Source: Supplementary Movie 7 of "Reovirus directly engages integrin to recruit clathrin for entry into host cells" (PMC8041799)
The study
The authors use force spectroscopy and confocal microscopy to test whether reovirus binds β1 integrin, and whether such binding affects clathrin in the host cell.

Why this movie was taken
It is a control without virus. A 400 nm gold nanoparticle carrying only Alexa 700 dye (red) is held on a hollow FluidFM cantilever by suction and pressed on a living CHO cell (500 pN, then 300 pN). The cell expresses the receptor JAM-A and clathrin light chain tagged with blue fluorescent protein, shown in green. Cells were filmed right after seeding on concanavalin A-coated dishes. Confocal images were taken every 2.01 s for about 10 min; playback is about 16x real time. Panels, judged from the frames: green upper left, red upper right, overlay lower right, lower left empty. No clock or scale bar is visible. In the analysis, clathrin signal around the particle is divided by that in a distant region of the cell.

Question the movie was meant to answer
Does the clathrin signal around the contact site of a dye-only particle change relative to elsewhere in the cell, and if so when?

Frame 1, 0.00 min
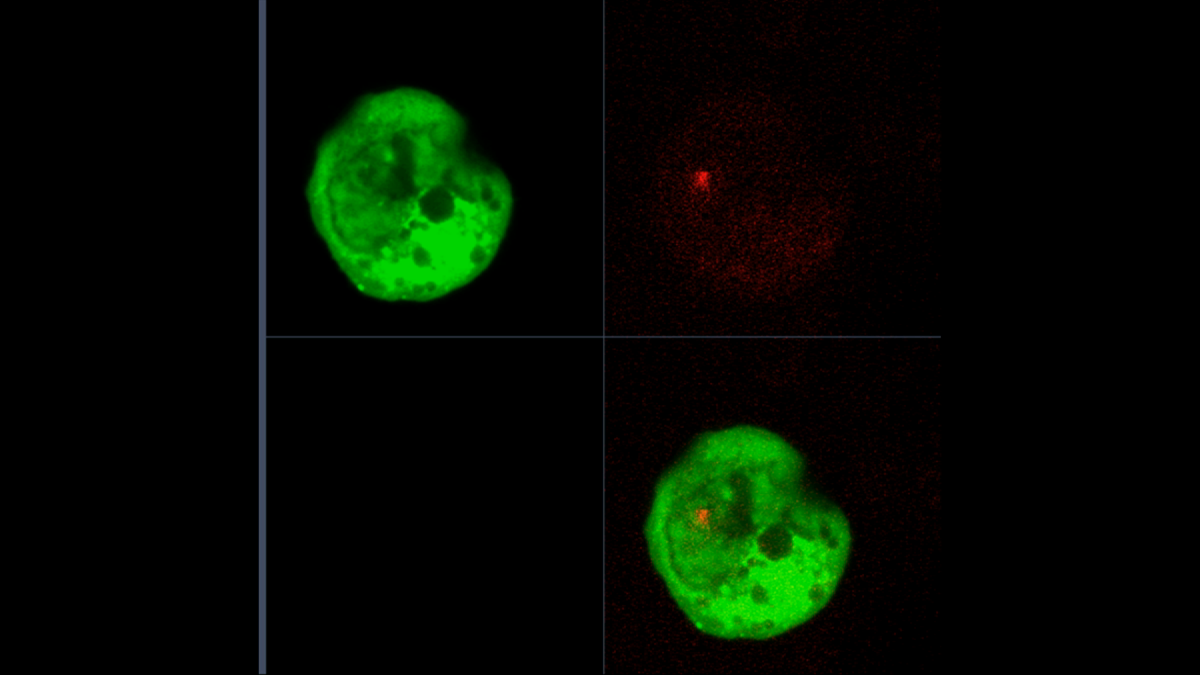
The system is a CHO cell's clathrin machinery facing a mechanical contact that carries no viral ligand. Clathrin triskelia exchange between a soluble cytosolic pool and coats, which bud vesicles from the plasma membrane and from trans-Golgi and endosomal membranes. Coated pits typically assemble within tens of seconds to a couple of minutes, so 2 s sampling could follow a local build-up. The cell carries JAM-A, but a dye-only bead offers neither it nor β1 integrin a reovirus protein to bind. The control therefore asks whether pressing alone gathers clathrin.

The freshly seeded cell is still rounded, with no spread lamella. Tagged clathrin fills the cytoplasm and is densest in a mass on one side, probably the perinuclear Golgi–endosome region plus overexpressed protein; its signal looks saturated, so further gains there would be hidden. Round clathrin-poor vacuoles stud this mass, and a few puncta at the cell edge may be coated structures. The Alexa 700 particle lies over a dimmer, curved-edged domain, possibly the nucleus. Clathrin forms no ring or patch beneath it; the spot is, if anything, slightly dim, perhaps from indentation or existing structure. This is the baseline, and one confocal plane cannot establish that the focus lies at the contact membrane.

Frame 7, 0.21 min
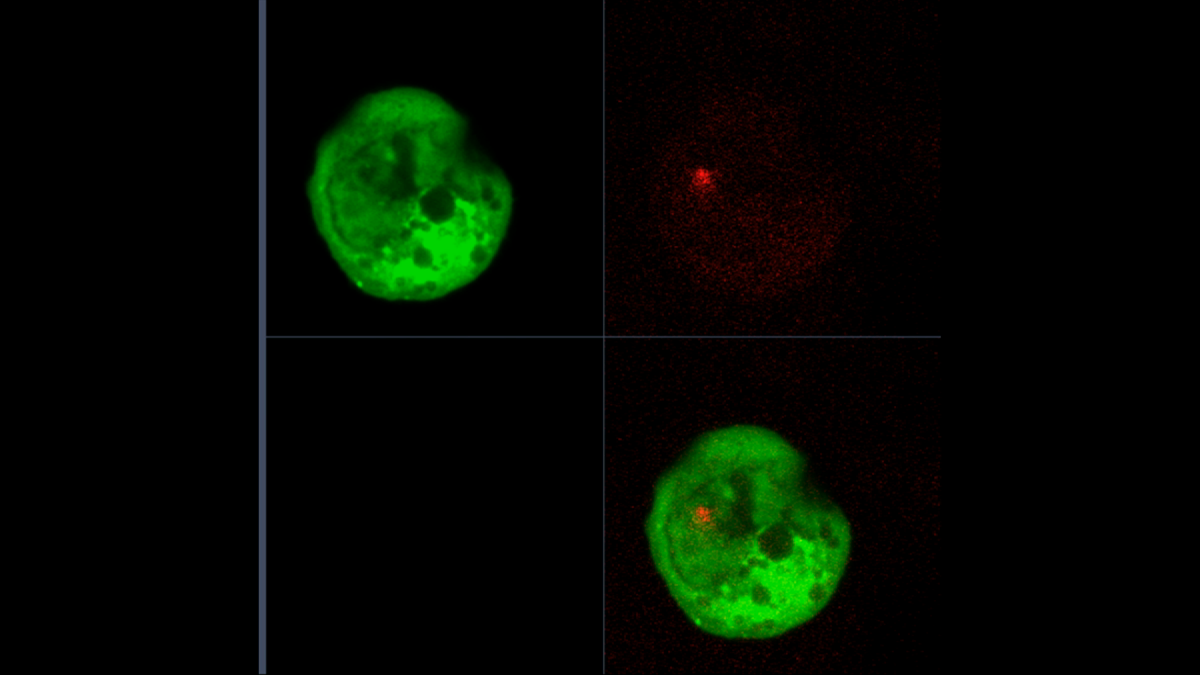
In its first 12 s or so under the bead, the cell's clathrin does not gather at the contact; the local signal instead falls faster than elsewhere. The spot beneath the Alexa 700 particle loses about 9–16% relative to several unsaturated regions of the same cell, while the particle itself grows roughly a quarter brighter. The likeliest reading is that the bead settles toward the imaged plane and dents the surface, displacing clathrin-bearing cytoplasm, although a small local focus change would look alike. Coats often need longer than this to assemble, so only a very fast gain under pressure is argued against.

Clathrin signal also falls smoothly across the whole cell, to about 87% of its start, and the densest mass drops partly out of saturation, resolving into patches between the vacuoles. This is most likely bleaching of the blue fluorescent protein under violet excitation. Uncoating would move clathrin from coats into the cytosol rather than dim both, and a large focal shift is unlikely because the vacuoles and cell outline keep their size and position. A raw decline at the bead therefore says little; comparison with a distant, unsaturated region is needed.

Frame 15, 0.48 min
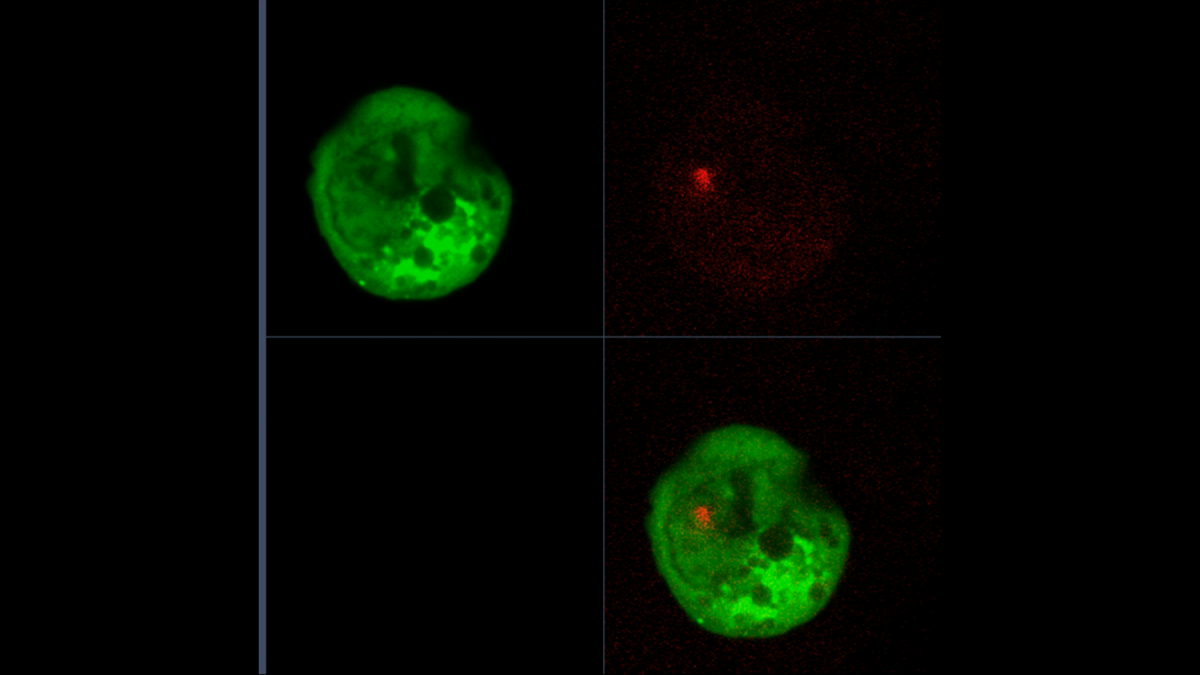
About half a minute in, the cell still gathers no clathrin at the contact; it has less there than at the start, relative to the rest of the cell. The spot beneath the Alexa 700 particle is now about 14–23% lower against unsaturated regions elsewhere, and it stands out as a darker round patch inside the same dim domain. A bead sinking into the surface and pushing cytoplasm aside would do this; a small change in focus at the contact could contribute. This window overlaps the time many coated pits need to start assembling, so the lack of build-up weighs a little more against a rapid response to pressing alone, though one or a few pits could be lost in the cytosolic signal.

Tagged clathrin keeps fading throughout the cell, to about three quarters of its starting signal, and the dense mass resolves further into patches and strands between unchanged vacuoles. The particle's signal brightens while clathrin fades, which favours bleaching of the blue fluorescent protein over general loss of focus. The mass is therefore probably emerging from saturation rather than dispersing. One bright spot at the cell margin persists throughout, as a long-lived coated structure or aggregate would. The cell stays rounded, with no clear spreading yet.

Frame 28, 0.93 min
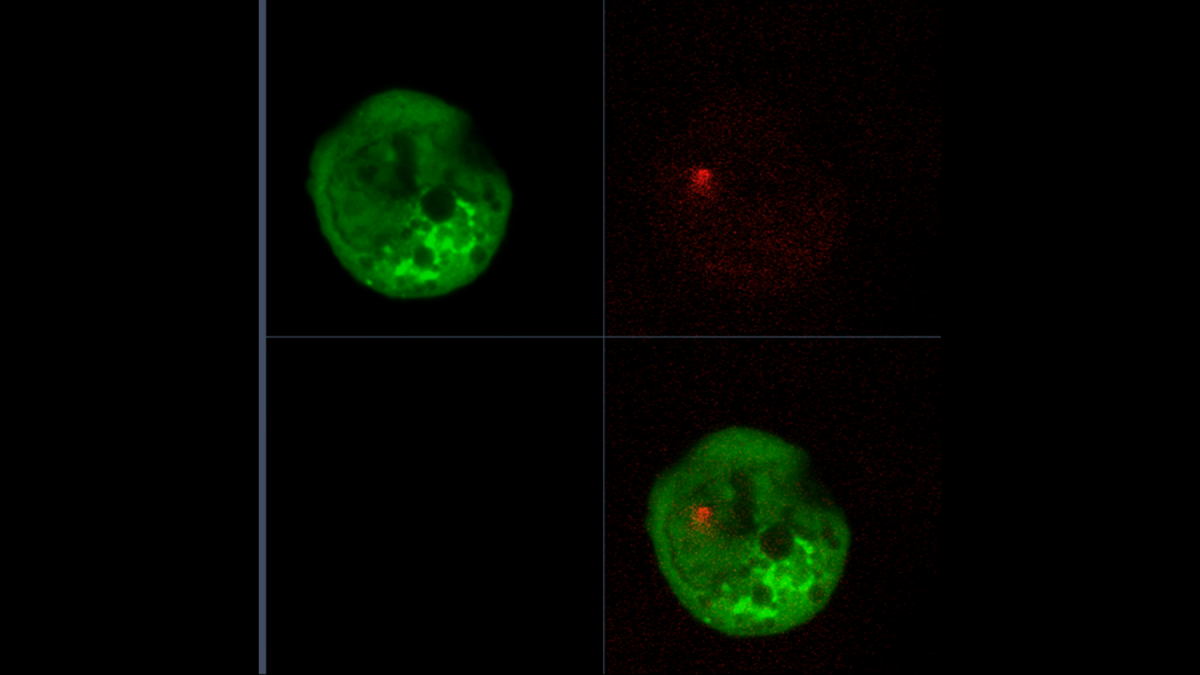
By nearly a minute, longer than many coated pits need to start assembling, the cell still builds no visible clathrin ring or patch around the Alexa 700 particle. Pressing without viral ligand has therefore not triggered strong local recruitment, though slower assembly or a few pits hidden in the cytosolic signal remain possible.

Tagged clathrin continues its smooth, cell-wide fade, as expected from bleaching. The dense mass now reads as a network of strands and patches packed between vacuoles that hold their places, so it is probably membrane-associated or aggregated clathrin rather than a freely mixing pool.

The bright marginal spot drifts slowly and steadily a short way inward or along the edge, dimming as it goes. It could be a coated structure or aggregate carried by the cortex, since the outline also draws in very slightly; its slow, small shift gives no sign of a vesicle being rapidly transported. The cell remains rounded, with no clear spreading.

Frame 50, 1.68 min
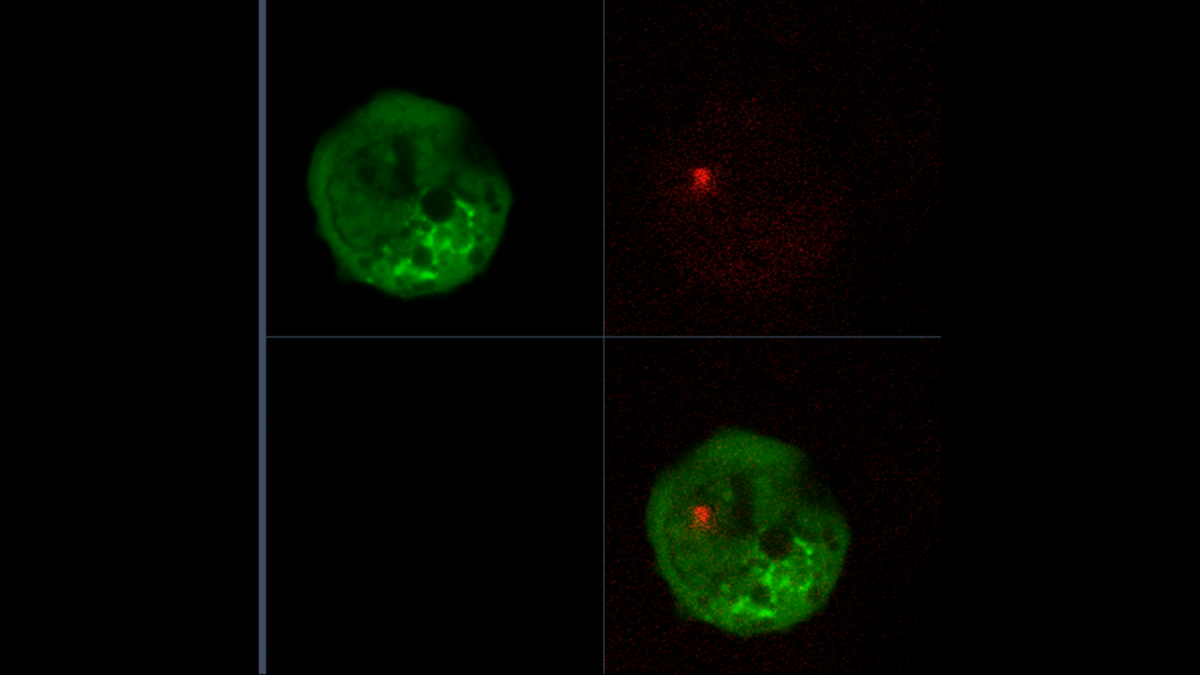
The cell now pushes out a small, rounded, dim protrusion at its margin, well away from the bead and beside the bright marginal spot. It is absent at 1.07 min, appears by 1.17 min, enlarges slightly and then holds, and a smaller bump shows further along the same edge by 1.68 min. The quick start and smooth outline suggest a bleb, in which membrane lifts off the actin cortex and cytosol flows in. The protrusion contains weak, even clathrin signal without strands or vacuoles, as soluble clathrin would give, though a thin or out-of-plane protrusion would also look dim. Freshly seeded, rounded cells often bleb; bead pressure, violet light or early spreading could also contribute, and this movie cannot separate them.

At the contact, the cell still builds no clathrin ring or patch around the steady Alexa 700 particle. This now covers much of a typical pit's lifetime, strengthening the case against marked recruitment by pressing alone. The cell-wide fade continues.

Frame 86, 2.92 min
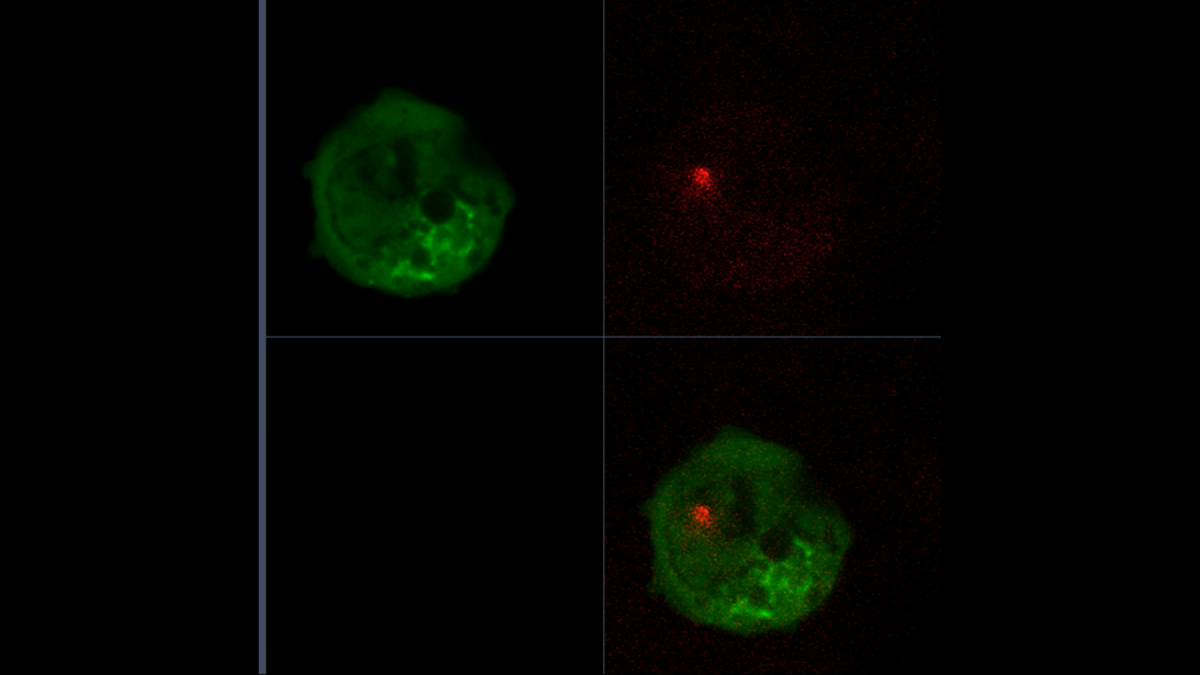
The cell is now blebbing at several places around its margin. A rounded bump rises at the edge nearest the large clathrin-poor domain, highest at about 2.2–2.5 min. A second bleb pops out on the flank beside the bead at about 2.5 min, and a third bursts out lower on the same flank at about 2.7 min, each inflating within roughly 5–15 s. The third forms next to the small bump noted at 1.68 min, which had flattened beforehand, while the first protrusion beside the marginal spot subsides by about 2.8 min. This fast, staggered turnover fits blebs better than a spreading lamella. In other cells, pressure inflates membrane where it detaches from the actin cortex for about 10–30 s, then a rebuilt actin cortex, probably contracted by myosin, pulls it back over 1–2 min (PMC4632591). Actomyosin is not labelled here. Because the sites are scattered, they probably reflect whole-cell tension or stress rather than a response confined to the contact.

Near three minutes, clathrin still forms no ring or patch around the steady Alexa 700 particle. The dense network keeps its layout as its signal fades, so the cell's surface is remodelling without visible clathrin recruitment to the bead.

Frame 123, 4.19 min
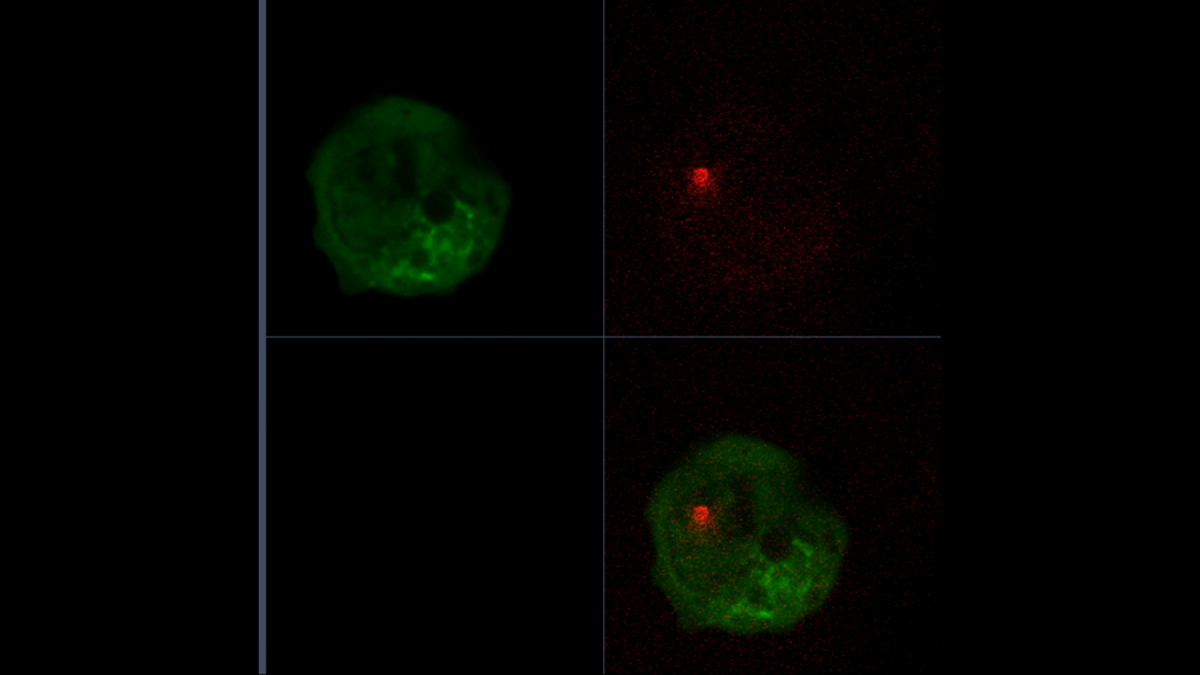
The cell keeps blebbing, with some protrusions subsiding as another forms. The bump at the edge nearest the large clathrin-poor domain flattens into a smooth contour, and those on the bead-side flank become lower and broader. At about 3.5 min a new protrusion rises within some 10–15 s at the margin near the bright marginal spot, close to where the first one formed, and it broadens by 4.2 min. Fast rise and retraction over a minute or two fit the bleb cycle described in other cells: membrane detaches, then a rebuilt actomyosin cortex pulls it back. A recurrence near the first site may mean weaker membrane–cortex attachment there, but that is a guess.

At just over four minutes, longer than most coated pits last, clathrin still forms no ring or patch around the steady Alexa 700 particle; the spot beneath it stays about a third dimmer than the clathrin immediately around it. The network between the vacuoles keeps its layout while fading, so bleaching remains the best explanation. The fainter signal also makes small, late gains harder to detect.

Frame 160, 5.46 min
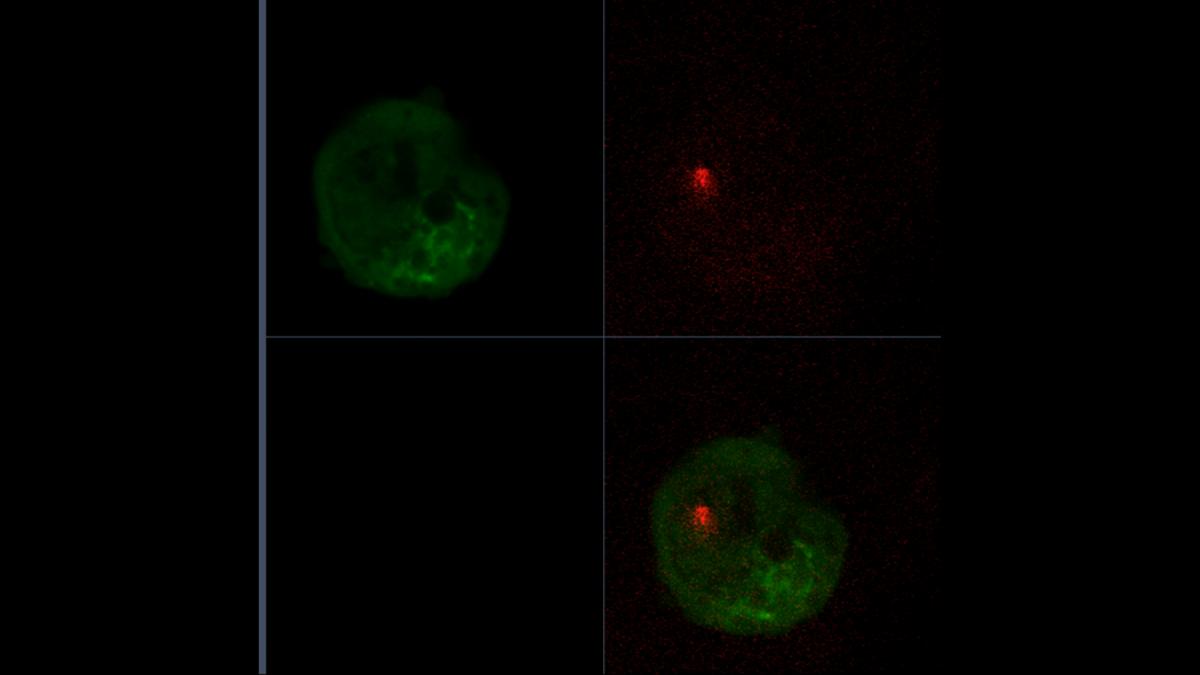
The cell continues its bleb cycle at new sites on opposite sides. At about 4.8 min a small rounded bleb bursts out within 10–15 s on the side opposite the dense clathrin network, beside the indentation in the outline, and then holds with little further growth. At about 5.2–5.3 min a second, fainter bleb pops out low on the bead-side flank, just beside the pointed protrusion near the marginal spot, which is flattening at that time. The faint, featureless clathrin signal of both again fits inflowing cytosol. The upper part of the flank, nearer the bead, smooths and draws slightly inward. Fast emergence at two places and slower retraction elsewhere suggest that cortical tension keeps finding new weak attachment points, though actomyosin remains unseen. The cell still does not spread.

Past five minutes, the contact has gained no visible clathrin ring or patch, and the Alexa 700 particle stays in place, as expected while suction holds it on the cantilever. Its steady position therefore says nothing about whether it is coupled to the moving surface. The network fades further without rearranging.

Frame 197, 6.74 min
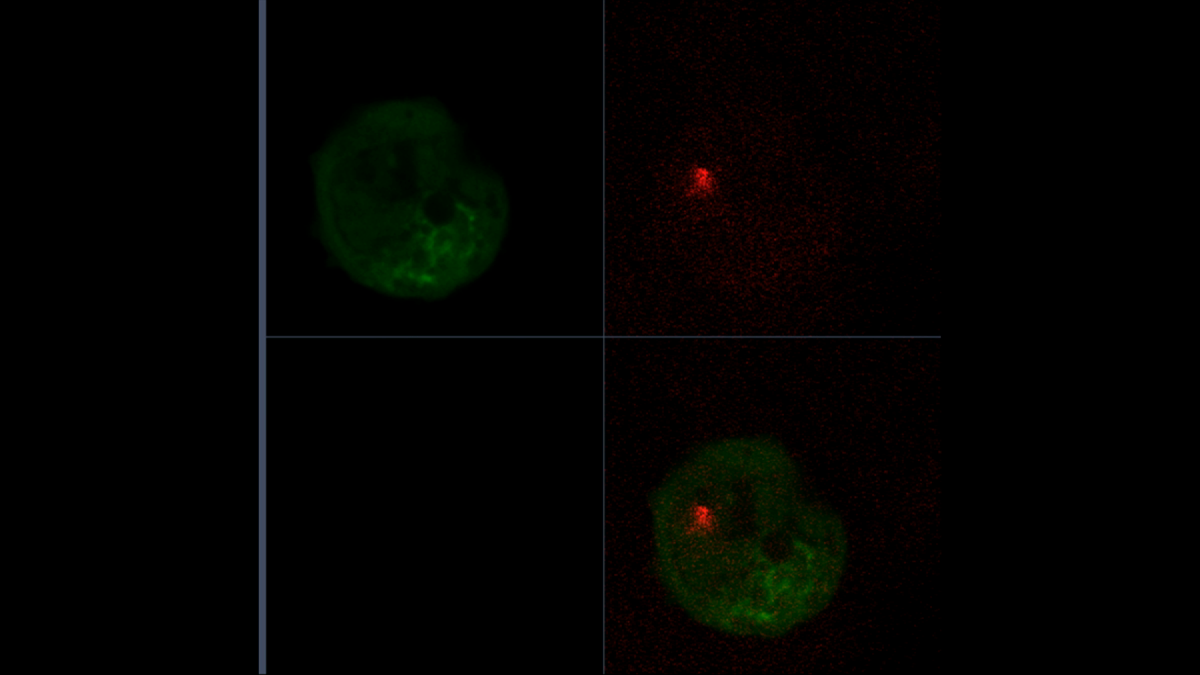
The cell pulls in its two latest blebs while raising smaller ones on the bead-side flank. The bleb beside the outline's indentation shrinks from about 5.8 min and is only a low shoulder by 6.7 min, nearly two minutes after it emerged. The faint bleb low on the bead-side flank holds until about 6.2 min and has mostly sunk back by 6.7 min. Rapid emergence and slower retraction fit a rebuilt cortex pulling the membrane back, though actomyosin remains unlabelled. Meanwhile the upper flank pushes out a small, angular bulge between about 5.75 and 5.95 min, which then grows little, and another low bump rises between it and the sinking bleb by about 6.5 min. The angular bulge lies at the margin nearest the bead, but earlier blebs arose all around the cell, so whole-cell tension explains it at least as well as local pressure.

The contact still gains no visible clathrin ring or patch after more than six minutes, and the spot under the Alexa 700 particle stays clearly dimmer than its surroundings. The network between the vacuoles keeps its layout as it fades, so neither bleb turnover nor sustained pressing visibly redistributes clathrin.

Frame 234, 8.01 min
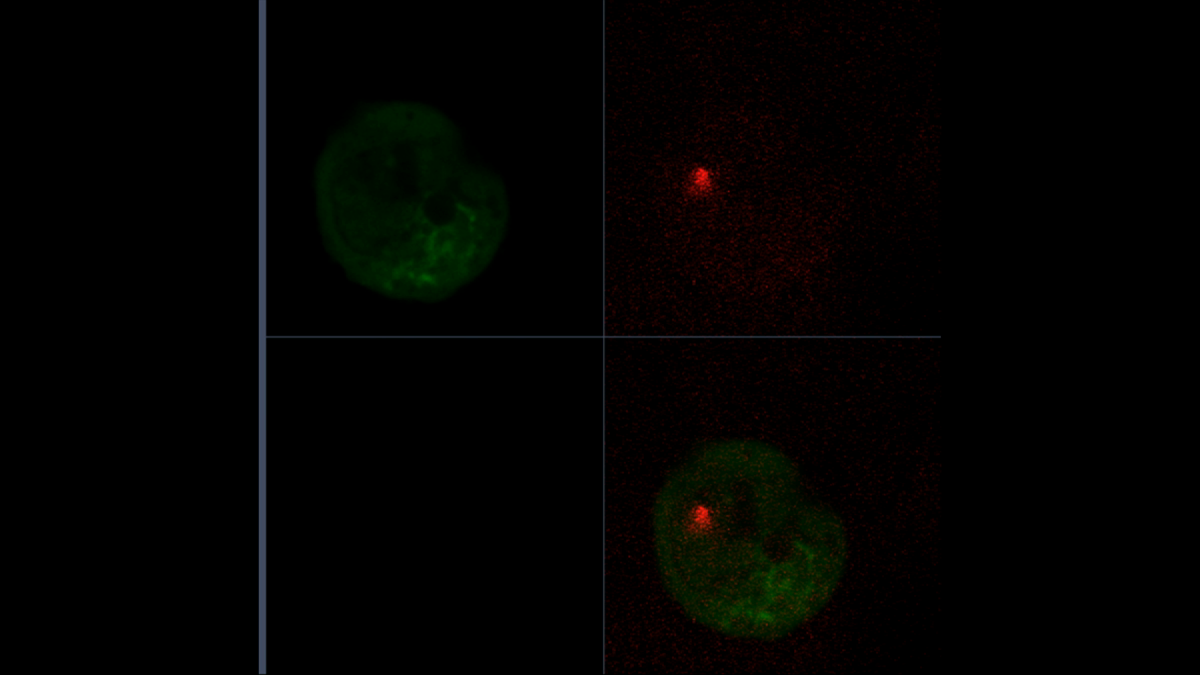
The cell draws its remaining protrusions back in and its margin becomes smoother. The shoulder beside the indentation and the low bumps on the lower bead-side flank flatten by about 7.3–7.5 min. The small angular bulge nearest the bead shrinks gradually from about 6.9 min and has merged into the contour by about 7.8–8.0 min. Up for close to two minutes, it behaved like the earlier blebs, so the cortex near the bead seems to recover much as it does elsewhere. No comparably distinct bleb replaces them; blebbing may be slowing, although faint protrusions are harder to see as the clathrin signal weakens.

Even at eight minutes, several times a typical coated pit's lifetime of about a minute (PMC2731173), clathrin forms no visible ring or patch at the contact. The Alexa 700 particle keeps its place and brightness over the same dim domain. The strands beside the large vacuole and along the opposite edge largely keep their arrangement while fading, so clathrin still shows no net movement toward the bead.

